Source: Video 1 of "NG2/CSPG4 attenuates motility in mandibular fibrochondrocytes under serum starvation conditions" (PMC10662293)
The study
The authors ask what NG2/CSPG4, a transmembrane proteoglycan that binds collagen VI, does in the migration of cells from mouse jaw-joint (mandibular condylar) cartilage, with and without serum. They compare control and NG2/CSPG4 knockout primary cells, reporter cells and an ectodomain-mutant line.

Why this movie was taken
It is the control-genotype, serum-free example in a set of four (control or knockout, with or without serum). Primary cells from 10-14-day-old C57BL/6J pups were grown in a culture insert, which was removed to leave a cell-free gap. Single panel, phase contrast, no fluorescent marker. Images were taken every 15 min for 24 h at 37°C and 5% CO2. The assay was run with and without mitomycin C, which suppresses proliferation; this movie is probably without it, but that is not stated. No scale bar or clock.

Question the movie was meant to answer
How do control cells at the gap edges behave over 24 h without serum, and how much of the gap do they cover?

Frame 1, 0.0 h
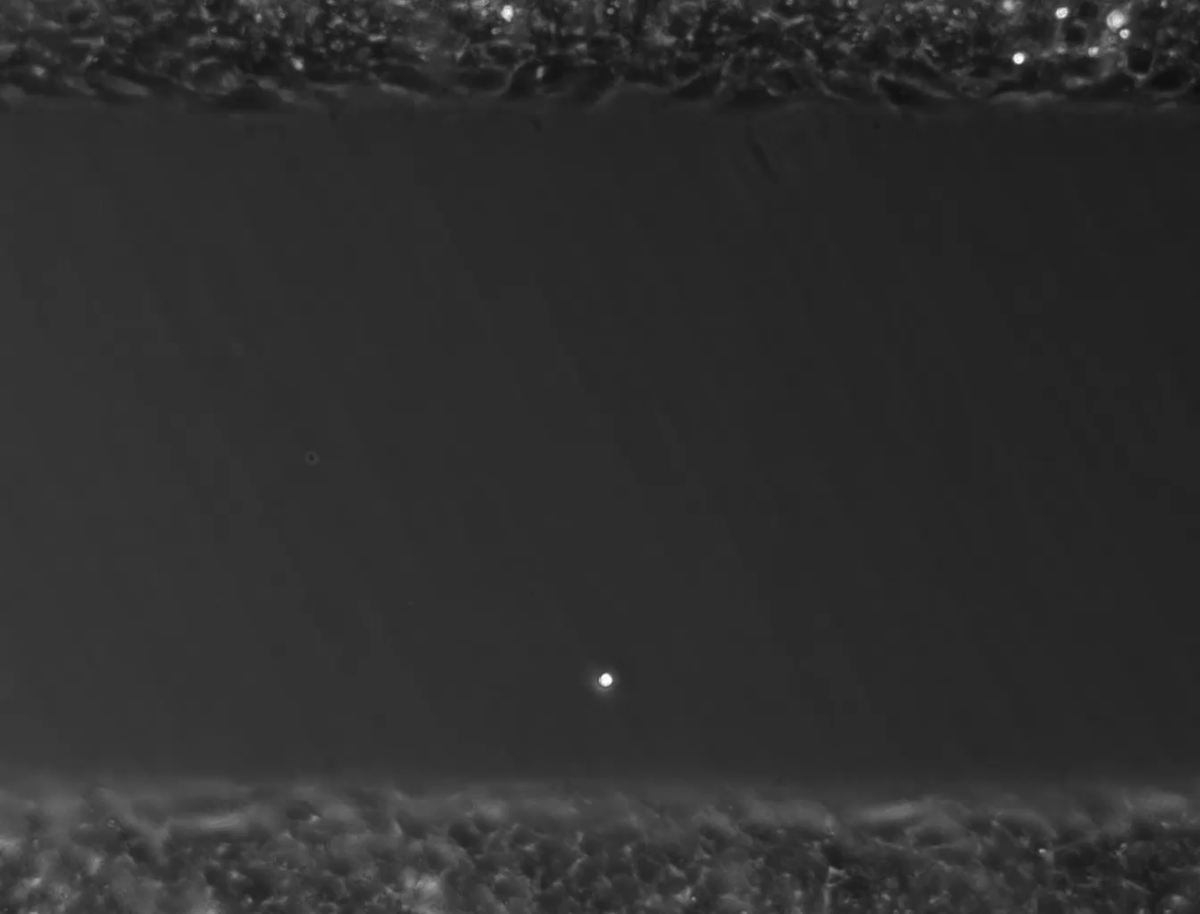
Two dense sheets of primary fibrochondrocytes from the mouse jaw joint face each other across bare substrate, released from confinement by removal of the culture insert. In cartilage these cells sit in a collagen-rich matrix, and NG2/CSPG4 spans their membrane, its ectodomain binding collagen VI outside while its short tail can connect to signalling and the cytoskeleton. In other cell types, NG2 influences adhesion, Rho-family GTPase activity and polarity. Cells at a free edge typically lose contact inhibition on one side, push out actin-driven lamellipodia, grip through integrins and pull forward by actomyosin contraction. Without serum they lack its growth factors and adhesive proteins, so the movie asks how far control cells advance on their intrinsic machinery and self-made matrix.

At this point invasion has not begun: both margins are nearly straight, still shaped by the insert wall, and no protrusions reach far into the gap, which spans roughly three-quarters of the field's height. Many cells at the upper margin lie elongated along the edge, so they are not yet polarised toward the space. The lower margin is too blurred to judge fine protrusions. The refractile round bodies on the upper sheet, and one in the gap, are probably loosely attached or dying cells, though those on the sheet could include mitotic ones.

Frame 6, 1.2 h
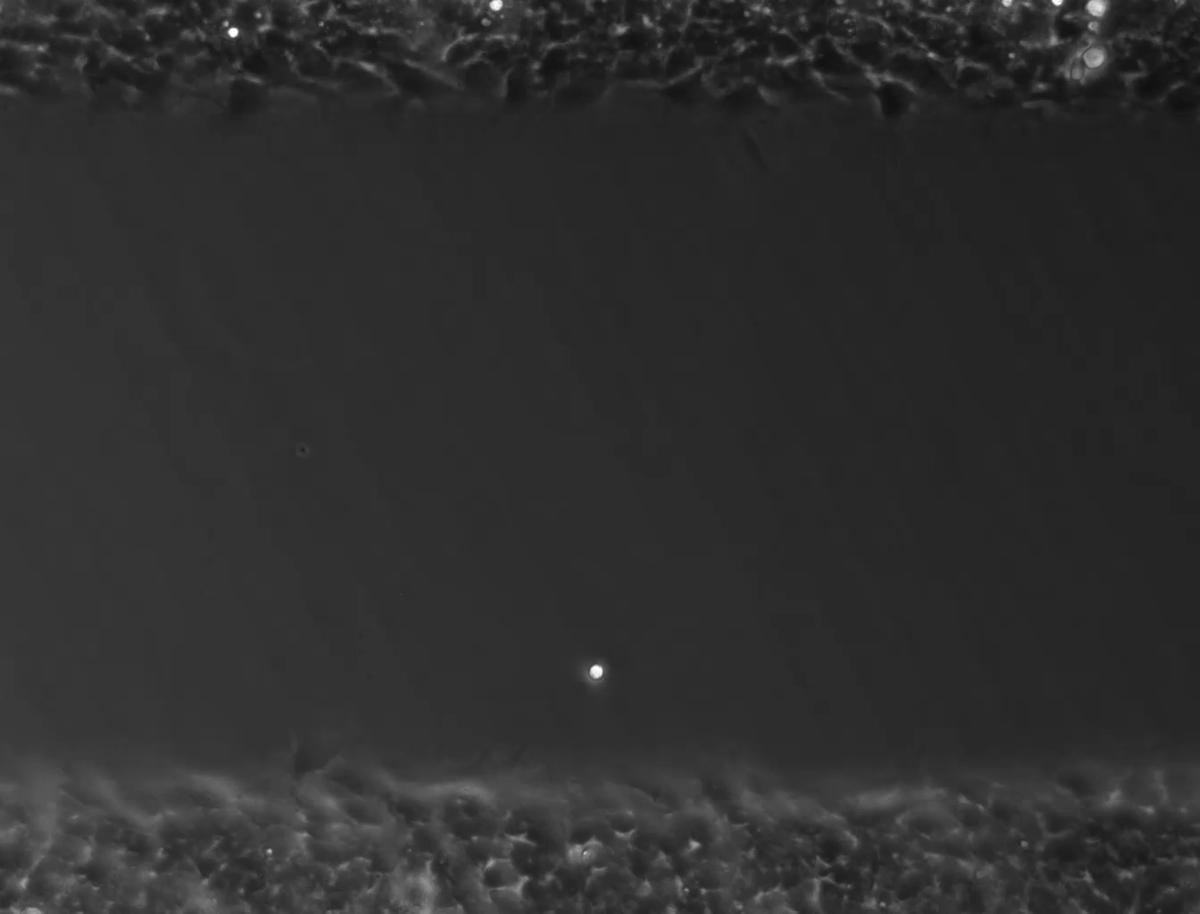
The edge cells are starting to break symmetry toward the free space, but singly rather than as a front. At the lower margin one fibrochondrocyte begins to push out within the first half hour, and by 0.7 h it has a thin, dark, fan-shaped extension that persists to 1.2 h. This persistence fits a spreading lamellipodium, probably Rac/Arp2/3-driven actin growth stabilised by new integrin adhesions. At the upper margin several cells that lay along the edge now show dark, wedge-shaped fronts pointing into the gap, so polarity is turning outward there too.

Such a quick start without serum suggests that loss of neighbours on one side is enough to trigger protrusion, perhaps helped by residual or cell-made matrix. Net advance is still very small: most of the apparent shift in the lower margin matches drift of the whole field. The round body in the gap drifts with the substrate marks and does not spread, so it is not migrating. Round bodies on the upper sheet change position, supporting loose attachment.

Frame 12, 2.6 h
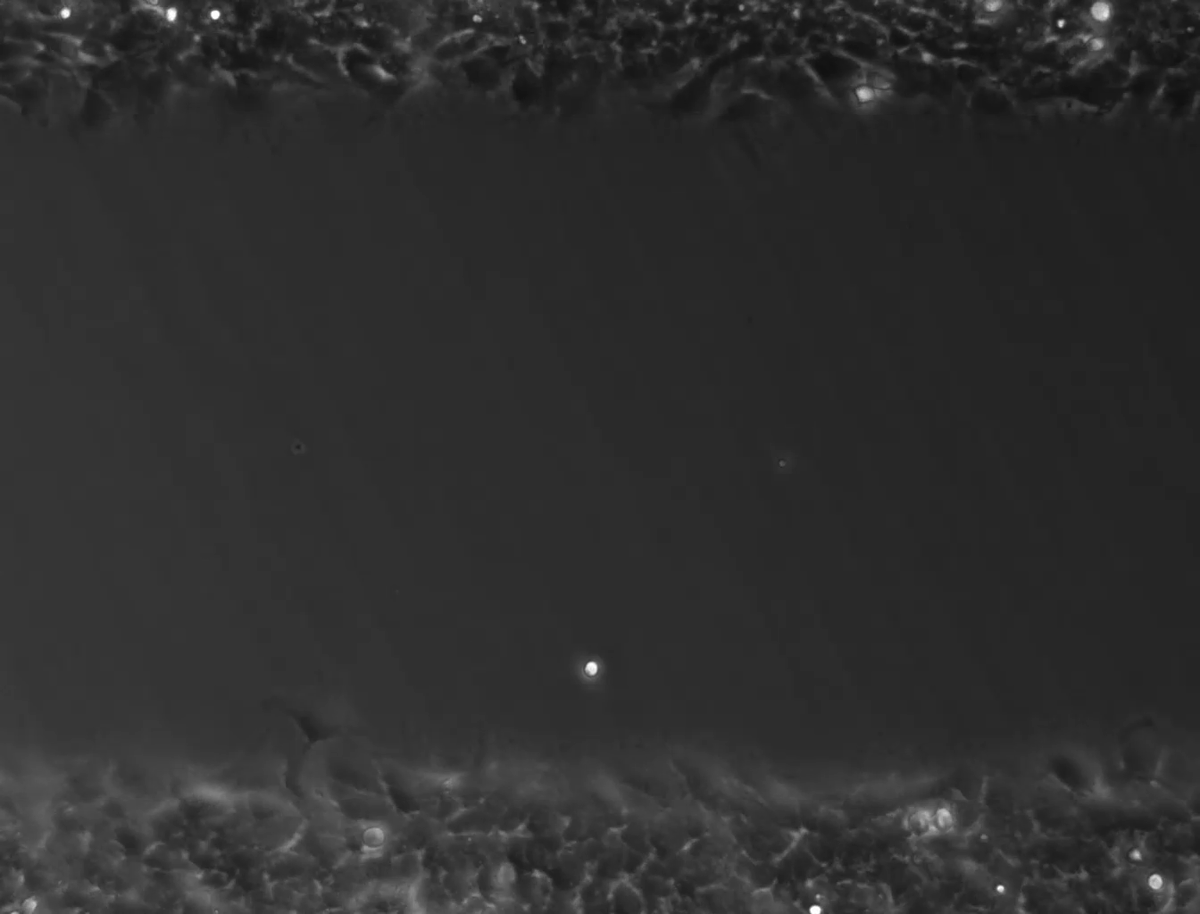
Several fibrochondrocytes divide during this interval. In the upper sheet, three cells near the edge are rounded and refractile by 2.2 h and each appears as a pair by 2.4 h; by 2.6 h two of the pairs have largely flattened back. The lower sheet shows the same sequence, including a ringed cell at 2.4 h that becomes a pair at 2.6 h. Division in serum-free medium argues against effective mitomycin C here. These cells had probably committed to the cycle before serum was withdrawn, so proliferation may add to gap coverage. One of them is an upper-edge cell that had a wedge-shaped front: it lost that front on rounding, as expected when mitotic cells dismantle adhesions and build a contractile cortex.

Meanwhile, the lower pioneer moves forward beyond field drift. Its fan leads, while a thin rear still links it to the sheet, suggesting traction at the front and slower release behind. Neighbours toward the far end of that margin begin protruding, but most of the gap remains empty.

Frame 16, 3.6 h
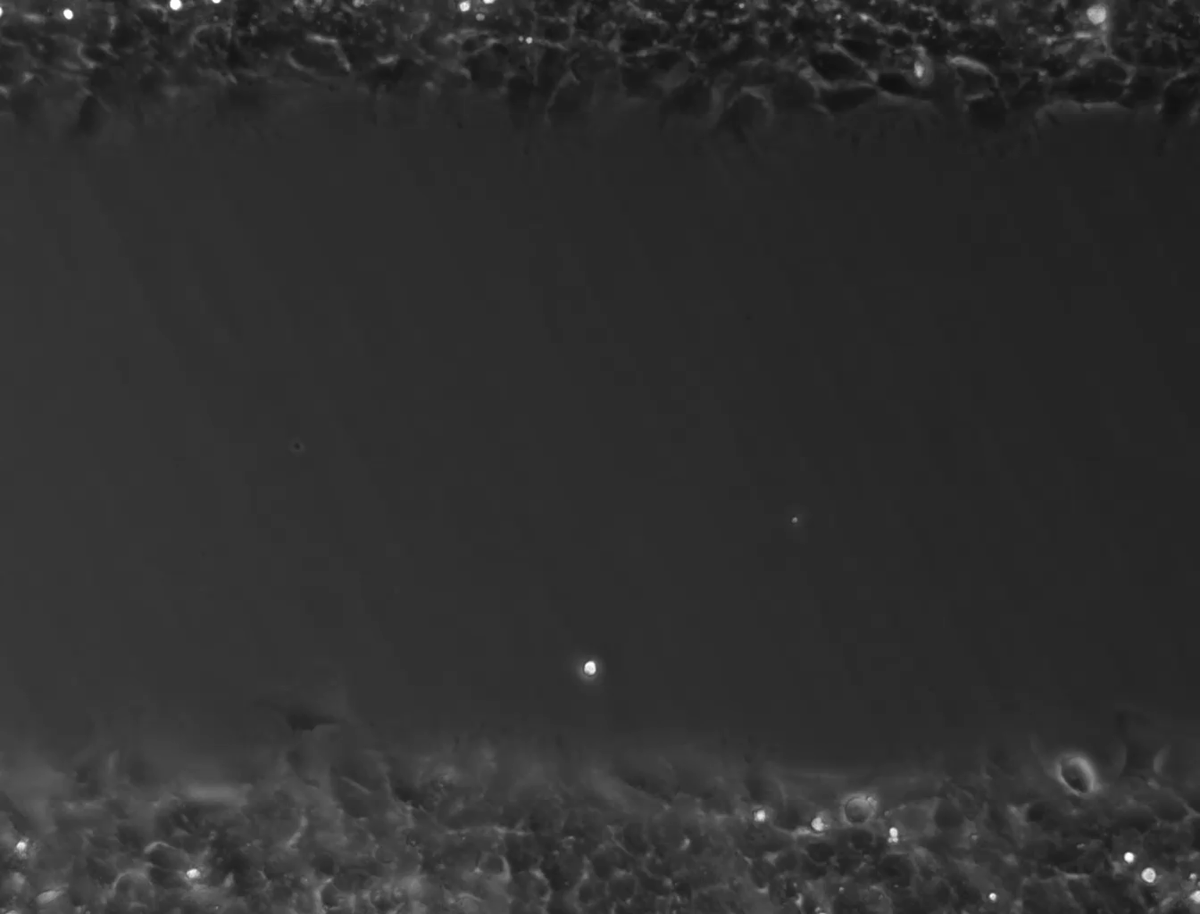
The sheets keep cycling cells between spreading and rounding, while net invasion nearly stalls. The daughter pairs seen at 2.6 h flatten back into both sheets within about half an hour, consistent with rapid rebuilding of integrin adhesions and cortical relaxation after cytokinesis, even without serum.

At the far end of the lower margin, one of the edge cells that faced the gap stays spread until 3.1 h, begins to contract by 3.4 h and is compact with a refractile rim at 3.6 h. Another cell deeper in that sheet also rounds. Both are probably entering mitosis, but retraction or detachment is possible until a pair appears.

The lower pioneer keeps its fan but gains almost no ground, and substrate marks are steady, so this is a real pause. Its thin rear becomes hard to follow by 3.6 h, perhaps because it is shortening or spreading. At the upper margin, cells spread more clearly at the edge, with only slight advance.

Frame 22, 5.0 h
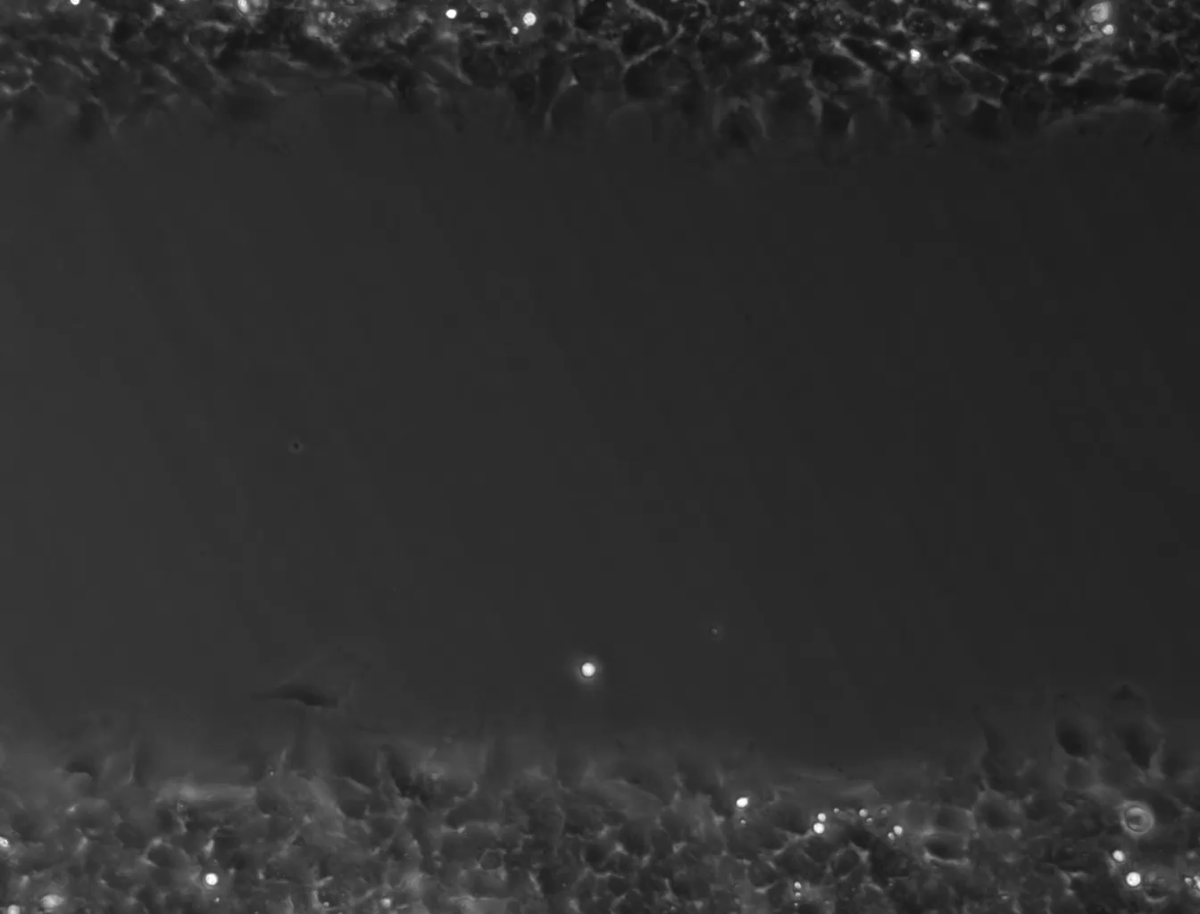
Both cells that rounded at 3.6 h were in mitosis: by 3.8 h each has a paired, pinched outline, and by 4.1 h the daughters are losing their refractile rims and spreading. The edge division also feeds the front. One daughter lies on the gap side of the other and is further into free space by 5.0 h, alongside a neighbour that is itself extending. Its open side and room to re-adhere probably repolarise it outward, so division only briefly interrupts migration. Another cell deeper in the lower sheet rounds by 4.8 h.

The pioneer's pause ends. Against steady substrate marks its body moves forward, mostly after 4.3 h, behind a faint, broad, curved lamella. This stop-and-go suggests that protrusion outpaces traction until adhesions mature and the rear releases, though these cannot be seen here. The pioneer still leads without a cohesive row behind it. Upper-edge cells remain spread but gain little ground, so coverage stays small and uneven.

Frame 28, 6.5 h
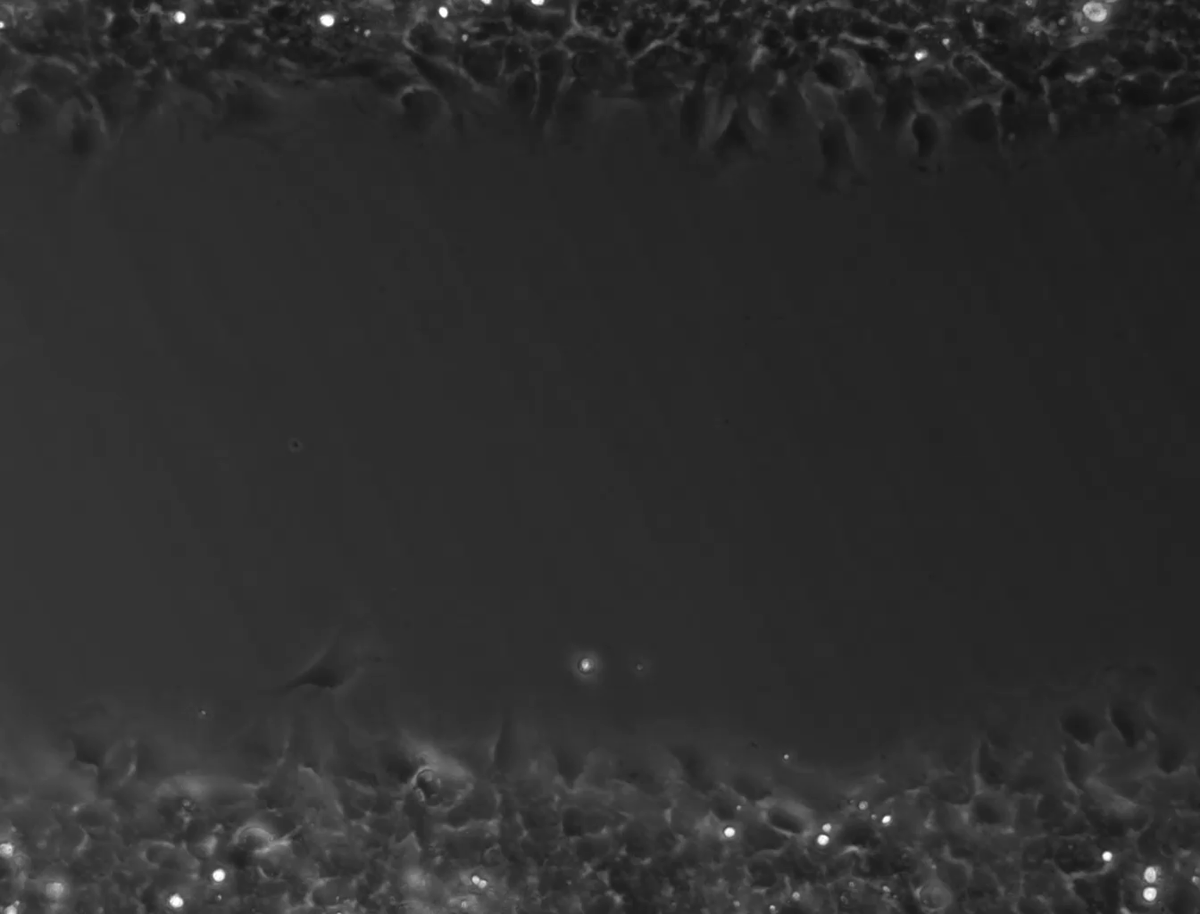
The upper sheet shifts from spreading to directed invasion: several edge fibrochondrocytes turn from broad, spread shapes into elongated ones pointing into the gap. Its margin had already crept out by spreading, so this is a change of mode rather than a late start. Over its middle-to-far half, cells gain ground gradually from about 5.5 h, while substrate marks stay put. Their spacing and uneven reach suggest loosely coupled mesenchymal migration, with each cell pulling on its own adhesions, rather than a cohesive epithelial-like front. Early spreading there was probably preparation for traction.

The lower pioneer changes little until about 6.2 h, then its body moves forward and narrows to a point facing the gap by 6.5 h. This probably reflects front-rear polarity strengthening as the trailing edge contracts. At the far end of that margin, the two leaders gain only slightly, with more spread cells visible close behind.

Division continues in the upper sheet, where a cell ringed at 5.3 h is a pair at 5.5 h. The ringed cell deeper in the lower sheet loses its rim by 5.5 h, consistent with completed mitosis although no clear pair is visible, and two other cells there are ringed by 6.5 h. Most of the gap is still open.

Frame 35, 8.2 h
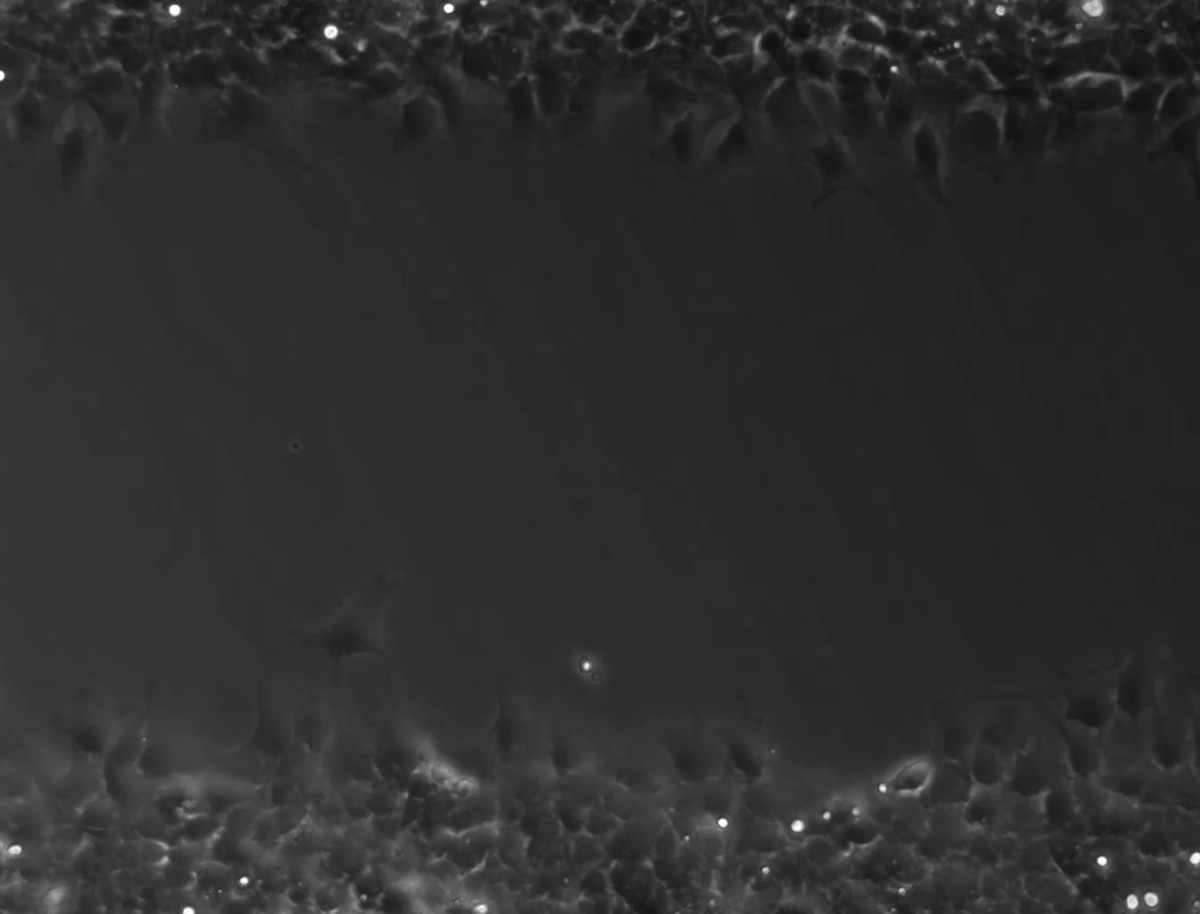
The lower pioneer makes its fastest sustained advance so far, then its polarity blurs. Its thin side extension retracts between 6.7 and 7.0 h, and from 6.2 to 7.9 h its body gains about 6% of the initial gap width. One dominant front with little sideways hold probably lets traction turn into displacement. By 8.2 h it is star-shaped and slowing: one broad protrusion still faces the gap, but others reach sideways, and fine strands trail toward the sheet, probably retraction fibres at lingering adhesions. Competing protrusions may now split traction and limit speed.

Other fibrochondrocytes follow. Along the lower margin, spread cells edge forward behind and beside the pioneer, and the far-end leaders gain ground. Upper-edge leaders extend pointed or forked tips, still individually, with modest gain.

Mitosis continues: one ringed lower-sheet cell becomes a pair at 7.0 h and flattens by 7.2 h, and an upper-sheet cell also divides around then. A lower-edge cell rounds at 8.2 h, probably entering mitosis. The gap remains mostly empty.

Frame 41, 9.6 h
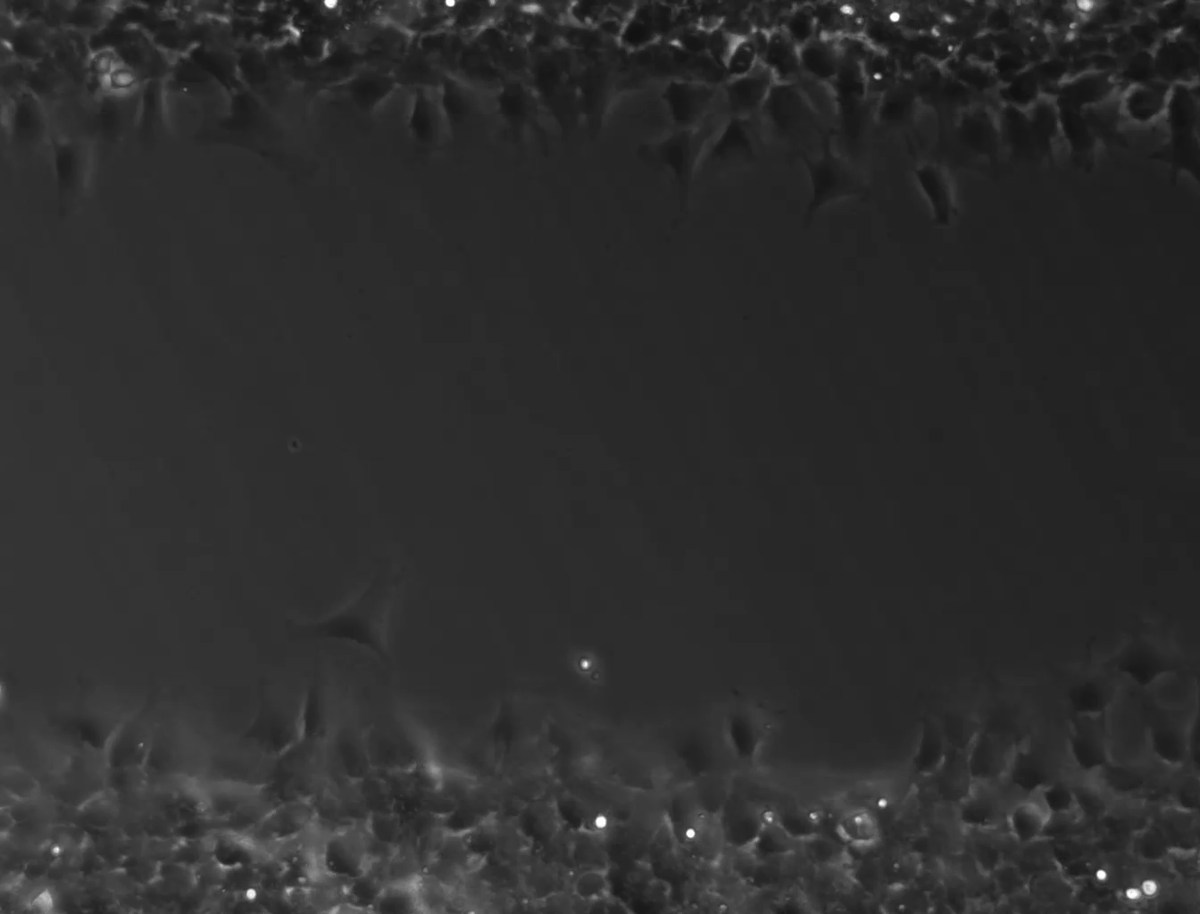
The lower-edge cell that rounded at 8.2 h was in mitosis: it is a pair at 8.4 h and flattens by 8.6 h. A slender cell, probably one of its daughters, then appears at the same spot pointing into the gap, again suggesting that free space helps daughters repolarise outward.

Divisions continue in both sheets: one deeper far-end cell rings at 8.9 h, pairs at 9.1 h and flattens by 9.4 h, and an upper-edge cell rounds by 9.4 h and looks divided at 9.6 h. Mitoses this late could still come from cells already in S phase at serum withdrawal, but autocrine growth signals become plausible.

The pioneer makes almost no headway. It goes from star-shaped to triangular, its trailing strands fade, and its sideways and forward protrusions persist, consistent with competing traction. Elsewhere a narrow upper leader gains clear ground, a mid-margin lower cell swings to face the gap and advances, and the far-end leaders edge forward. Most of the gap remains uncovered.

